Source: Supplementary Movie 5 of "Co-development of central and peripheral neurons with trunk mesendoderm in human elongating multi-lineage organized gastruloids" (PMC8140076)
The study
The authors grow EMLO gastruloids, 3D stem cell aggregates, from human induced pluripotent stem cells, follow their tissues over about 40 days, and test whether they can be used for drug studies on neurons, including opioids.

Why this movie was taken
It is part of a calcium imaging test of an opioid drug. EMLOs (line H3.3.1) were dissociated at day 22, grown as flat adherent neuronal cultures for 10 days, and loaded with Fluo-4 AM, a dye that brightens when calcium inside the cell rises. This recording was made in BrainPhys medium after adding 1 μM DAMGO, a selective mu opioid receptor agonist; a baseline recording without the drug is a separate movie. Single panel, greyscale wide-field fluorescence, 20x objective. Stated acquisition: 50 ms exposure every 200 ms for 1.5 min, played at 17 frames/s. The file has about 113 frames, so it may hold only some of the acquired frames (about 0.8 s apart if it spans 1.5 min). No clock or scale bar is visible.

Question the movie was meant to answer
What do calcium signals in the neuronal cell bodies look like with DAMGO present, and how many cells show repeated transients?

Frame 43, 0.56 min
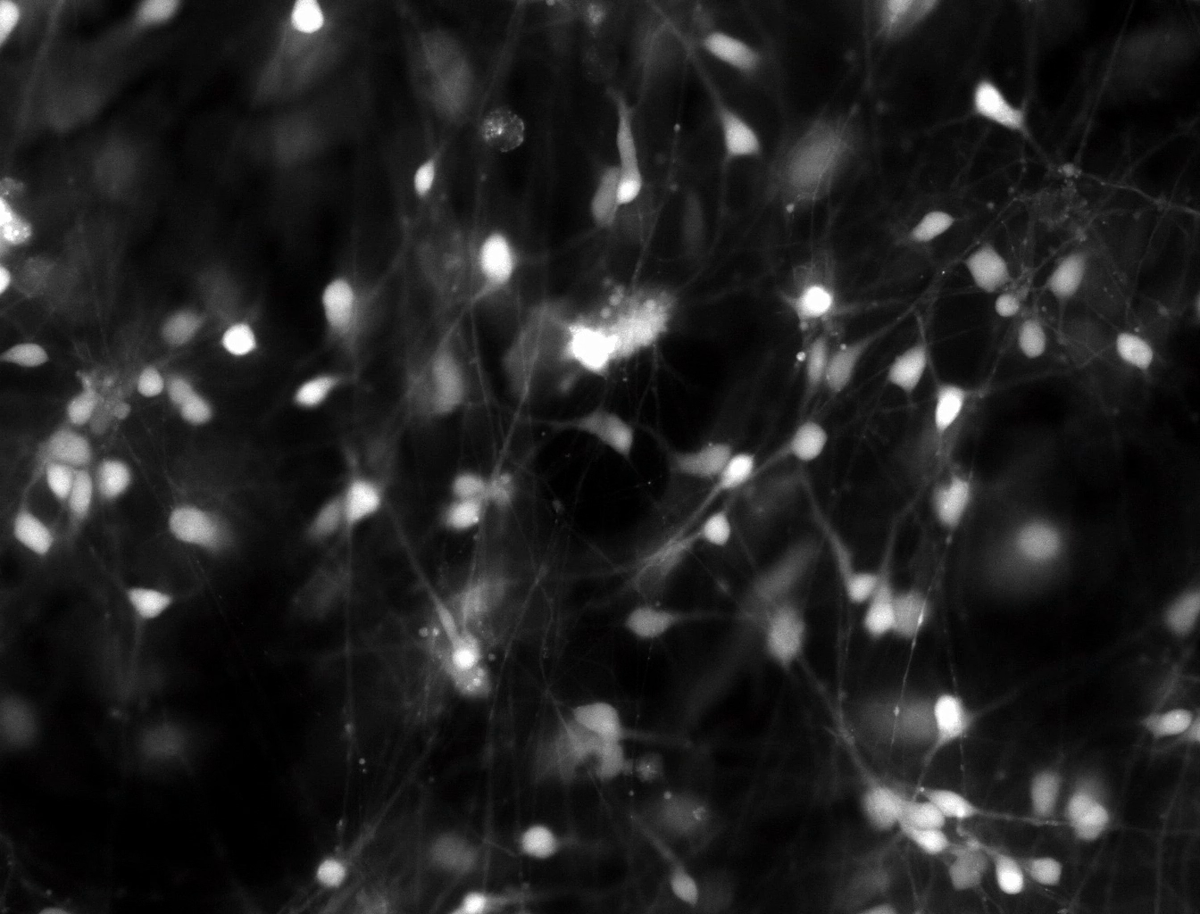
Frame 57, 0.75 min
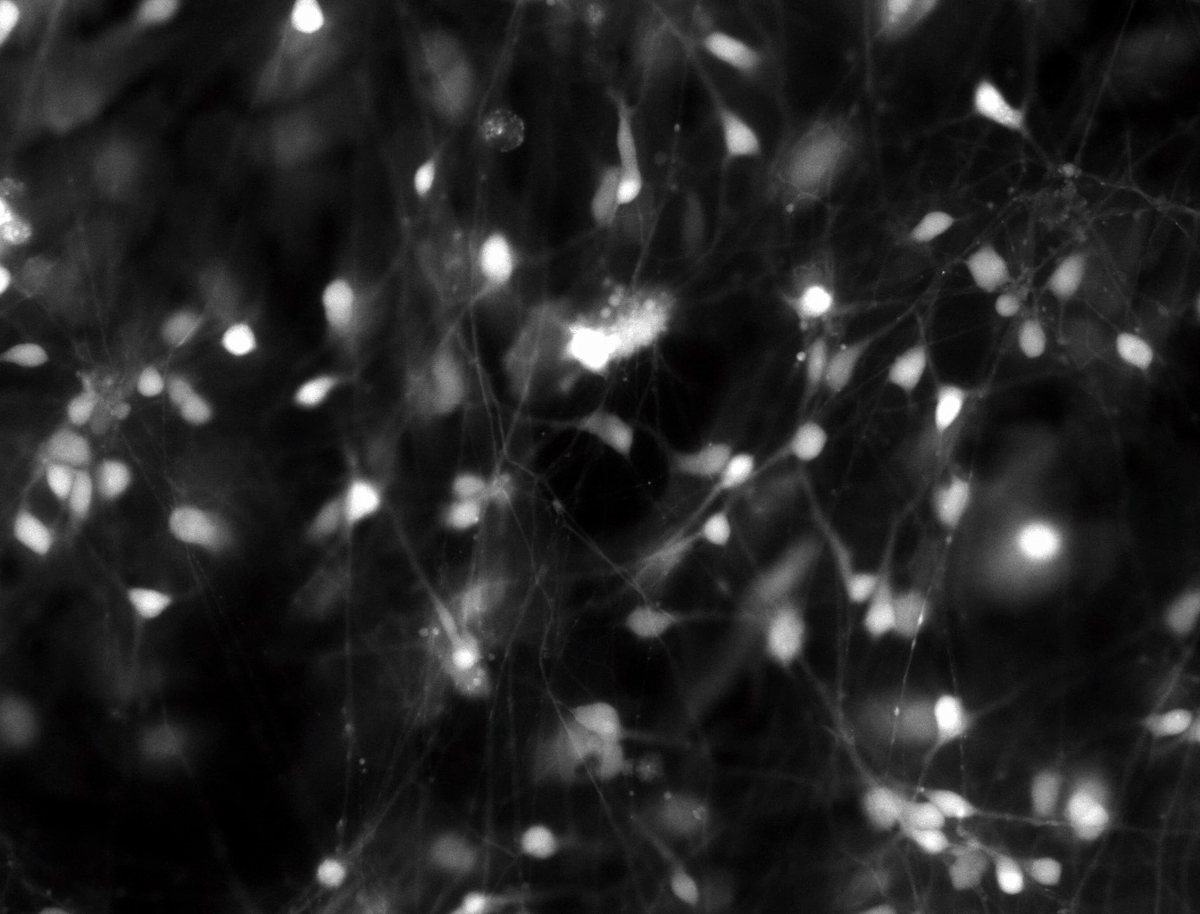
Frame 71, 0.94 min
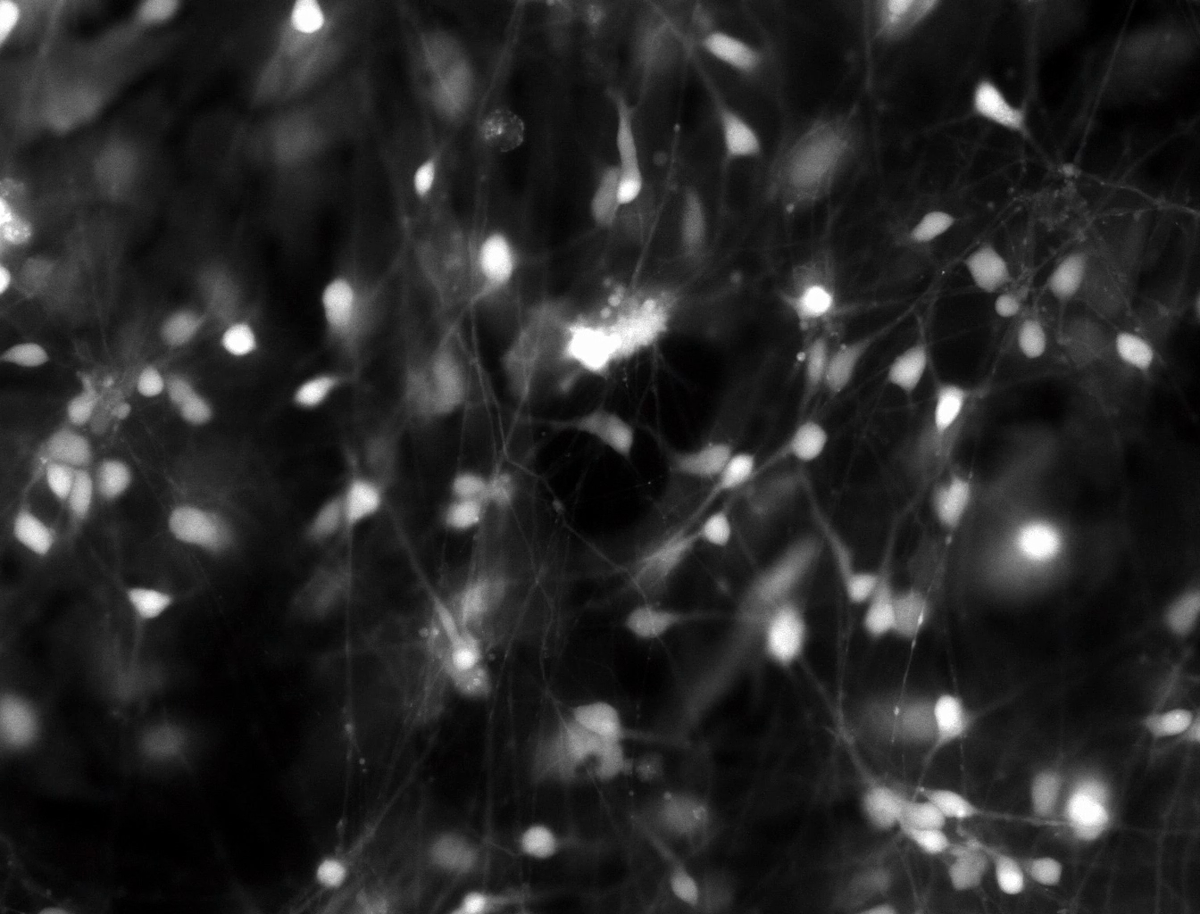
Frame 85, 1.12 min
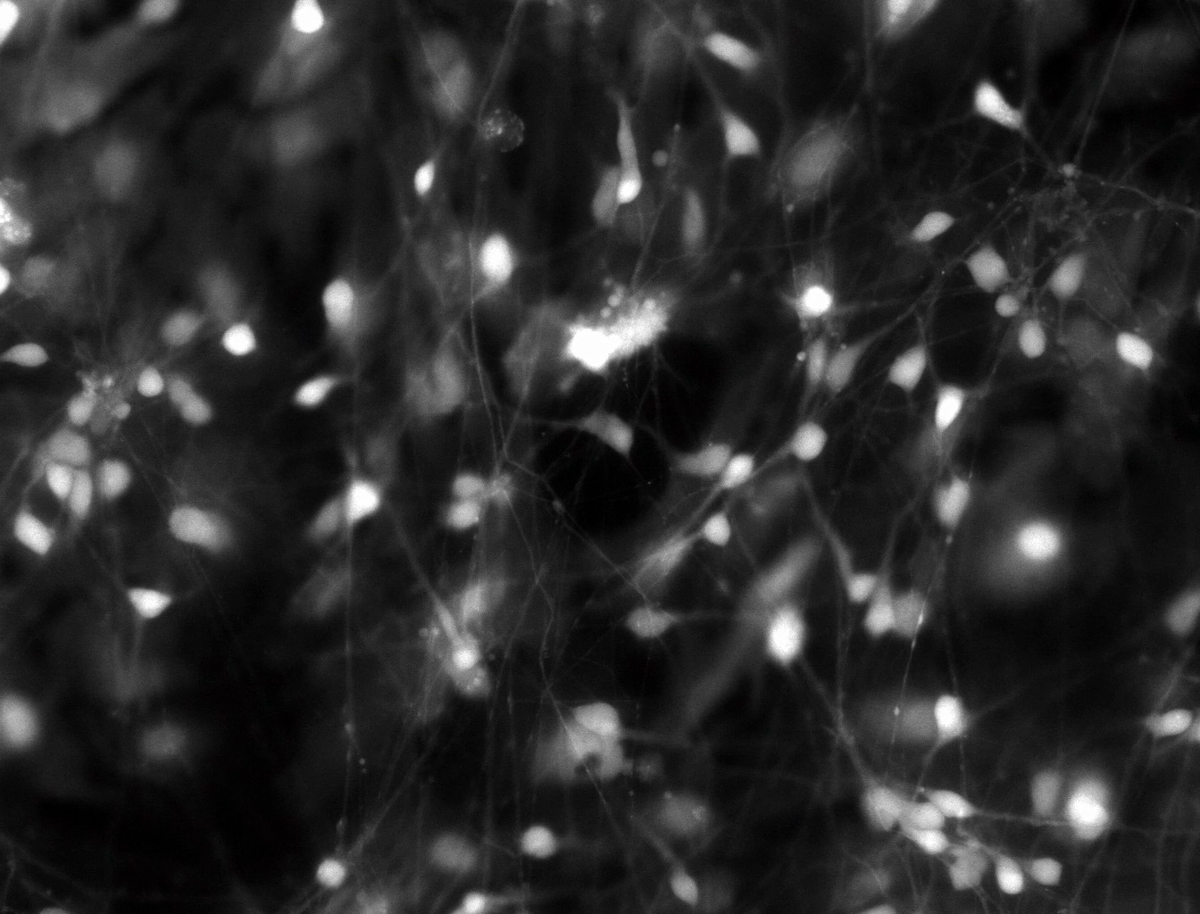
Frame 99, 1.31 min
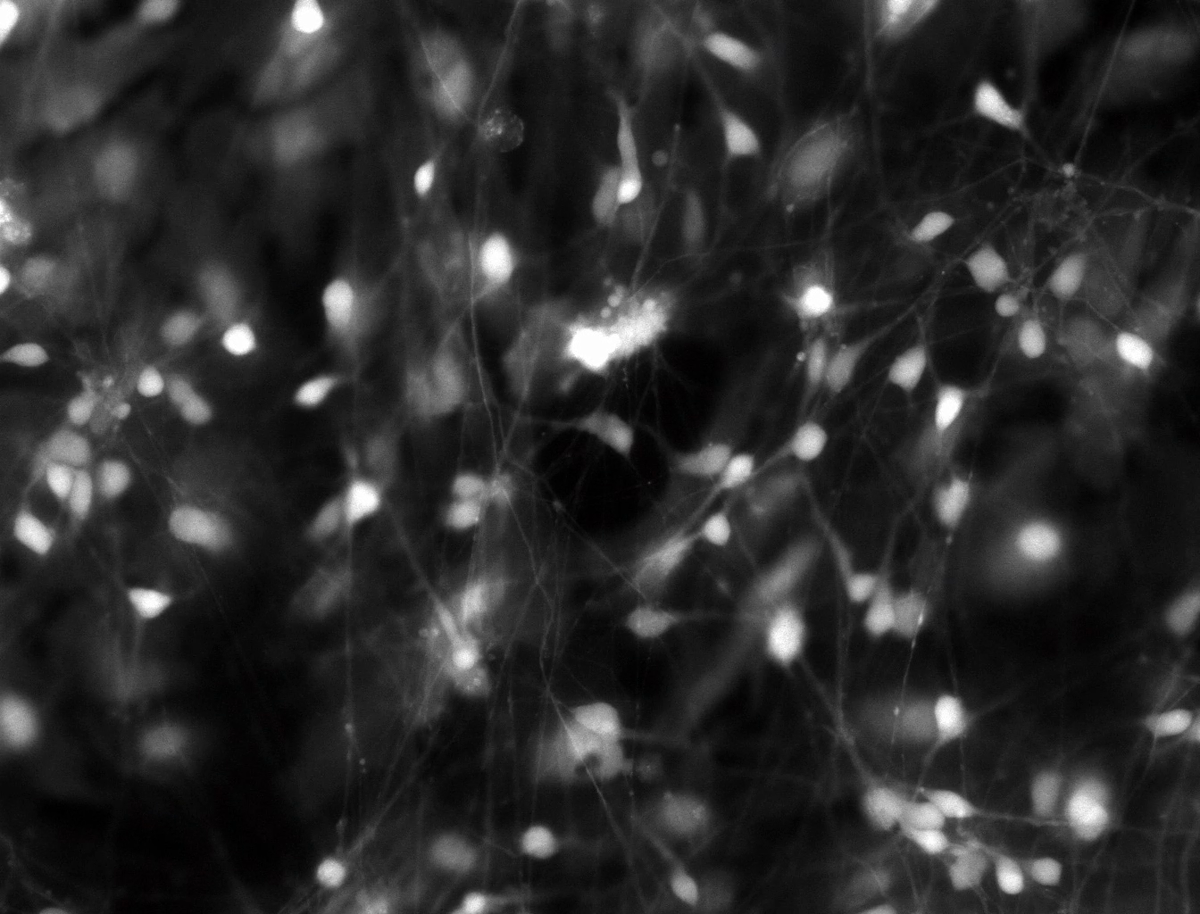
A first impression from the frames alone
The flattened cell layer gains calcium signal while most neuronal cell bodies lose signal. The frames show opposite trends: most in-focus neuronal somata and debris dim slowly, while many broad flattened cells become visible or brighter from about 0.4 min and stay up to the end. Bleaching alone can only lower signal, so the flattened cells need a real gain in calcium or dye, or a change in focus. Inference: glia or progenitors release stored calcium and admit more, in response to DAMGO, medium exchange or the excitation light. If so, the strongest response in this dish is outside the neurons, and the assay, which counts neuronal transients, would miss it. Mu receptor signalling to calcium in glia has been reported elsewhere; nothing here shows that these cells carry the receptor.

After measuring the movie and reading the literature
Dim background cells brighten as neurons fade
In the one opioid recording, 39 of 42 dim background regions brightened, mostly about twofold, while only 4 of 69 bright cell bodies did, but no matched control exists, so the drug, adding the drug and the imaging light cannot be told apart as the cause.

The tests that would name a cause are missing: no vehicle addition, no naloxone movie, no baseline of the same field, and no stain of the responding cells. What follows is one movie and one field.

The reader saw something real. Bright cell bodies, mostly neurons, fade as Fluo-4 does under excitation, while dim regions brighten: 39 of 42 of the dimmest rise, about twofold, against 4 of 69 of the brightest. Of 64 soma-sized risers, 63 keep a gain after local background is subtracted. The image does not drift, edges sharpen or soften no differently from the baseline movie, and a cell-free hole darkens. Onsets are staggered. A calcium rise is the natural reading, but no calcium-insensitive channel proves it.

Two parts of the description need narrowing. The rise starts earlier than frame 33, at a median of frame 20 after bleach correction. And 'flattened' is by eye: segmented risers and faders have similar areas, so the numbers separate dim from bright, not one cell type from another.

In the baseline movie 3 of 216 regions rise and all six dim or flat areas I chose fade. That counts against light alone, yet only weakly, because the field is different and has few flat cells.

Three triggers remain. Light alone makes a human glial line climb slowly in Fluo-4 (PMC3209432), and the rise follows the start of recording. Against it stand the baseline movie, the absence of a bleaching gradient and a fitted origin off the image centre. The drug was pipetted straight into the well, and mechanical disturbance can start glial waves (PMC5640625), though these slow scattered onsets are not a clean wave. DAMGO raises calcium in mouse astrocytes through their own receptors (PMC6628279), at a far higher pipette dose. I give light 35%, addition 25%, DAMGO 22%.

The passages and Fig. 9 report only neuronal somata. My transient counts, 33 of 89 at baseline and 4 of 65 with DAMGO, agree in direction with the paper's text, although Fig. 9f as drawn does not.

The value is a caution: in this mixed culture a large signal change sits outside the scored cells and has no matched control. One vehicle recording and one naloxone recording of the same flat-cell-rich field, at lower light, would separate the options. As it stands, this is probably familiar glia-like behaviour in a new culture, not a finding about opioids.

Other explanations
1. DAMGO acting on these cells, about 22%. For: not seen in 1 baseline movie; DAMGO raises astrocyte calcium in mouse slices, lost with naltrexone or astrocyte receptor deletion. Against: no receptor or glial stain of these cells; no naloxone movie; the cited dose was 500 uM by pipette, not 1 uM; interval from addition to recording unstated.
2. Adding drug to the well (flow, mixing, ATP), about 25%. For: added directly to chamber wells, no vehicle addition described; neighbours rise together; mechanical stimulation starts astrocyte waves. Against: slow, widely spread onsets are not a crisp wave; pixel size uncalibrated.
3. Injury, or dye redistribution without a calcium rise, about 10%. For: no calcium-insensitive channel. Against: 26/64 pass a peak, some only marginally; no test excludes it.
4. Focus, scatter or display scaling, about 5%. Against: sharpness, drift, annulus and dark-hole checks. Out-of-plane focus of the lower cells was not tested separately.
Remaining few per cent: spontaneous activity.
Modifier, not a mechanism: the fields differ (correlation 0.02) and baseline has few flat cells, so absence at baseline is weak evidence for the drug and also weak evidence against light.

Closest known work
Nearest: PMC3209432 (passages opened). Same: human glial line, Fluo-4, slow sustained calcium rise under 480 nm light. Differs: retinal line expressing opsins, no neurons, no opioid, longer flashes.
PMC6628279 (passages opened). Same: DAMGO raises glial calcium. Differs: mouse slice, identified astrocytes, receptor deletion, 500 uM by pipette, event counts.
PMC5640625 (passages opened): mechanically started astrocyte waves at 9-23 um/s.
PMC5552860 (passages opened): 415/540 nm light raises calcium in human adipose stem cells.
PMC7642238 (passages opened): blue-light phototoxicity of BrainPhys.
PMC7064637 (opened): returned passages were references only, not used.
PMC10060658, PMC11960892: search hits only, not opened.
Left as new: only the setting, unidentified cells in human gastruloid-derived culture. No new mechanism is shown.

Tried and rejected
Focus change: same sharpness course in both movies. Display gain or veiling light: dark hole falls, net gain persists. Drift: none. Matching the baseline field to the DAMGO field: failed, so no same-cell comparison. Light map from bleaching: no trend in either movie. Origin fit: bootstrap excludes the image centre in y, so the centre-first order does not establish illumination. Apparent spread of 28 px/s not used, since frame time and pixel size are uncertain. Separating flat cells from neurons by area or edge: areas and edges alike, so identity rests on appearance. Last search returned 'no searches left', so the search for opioid responses in cultured glia is incomplete.

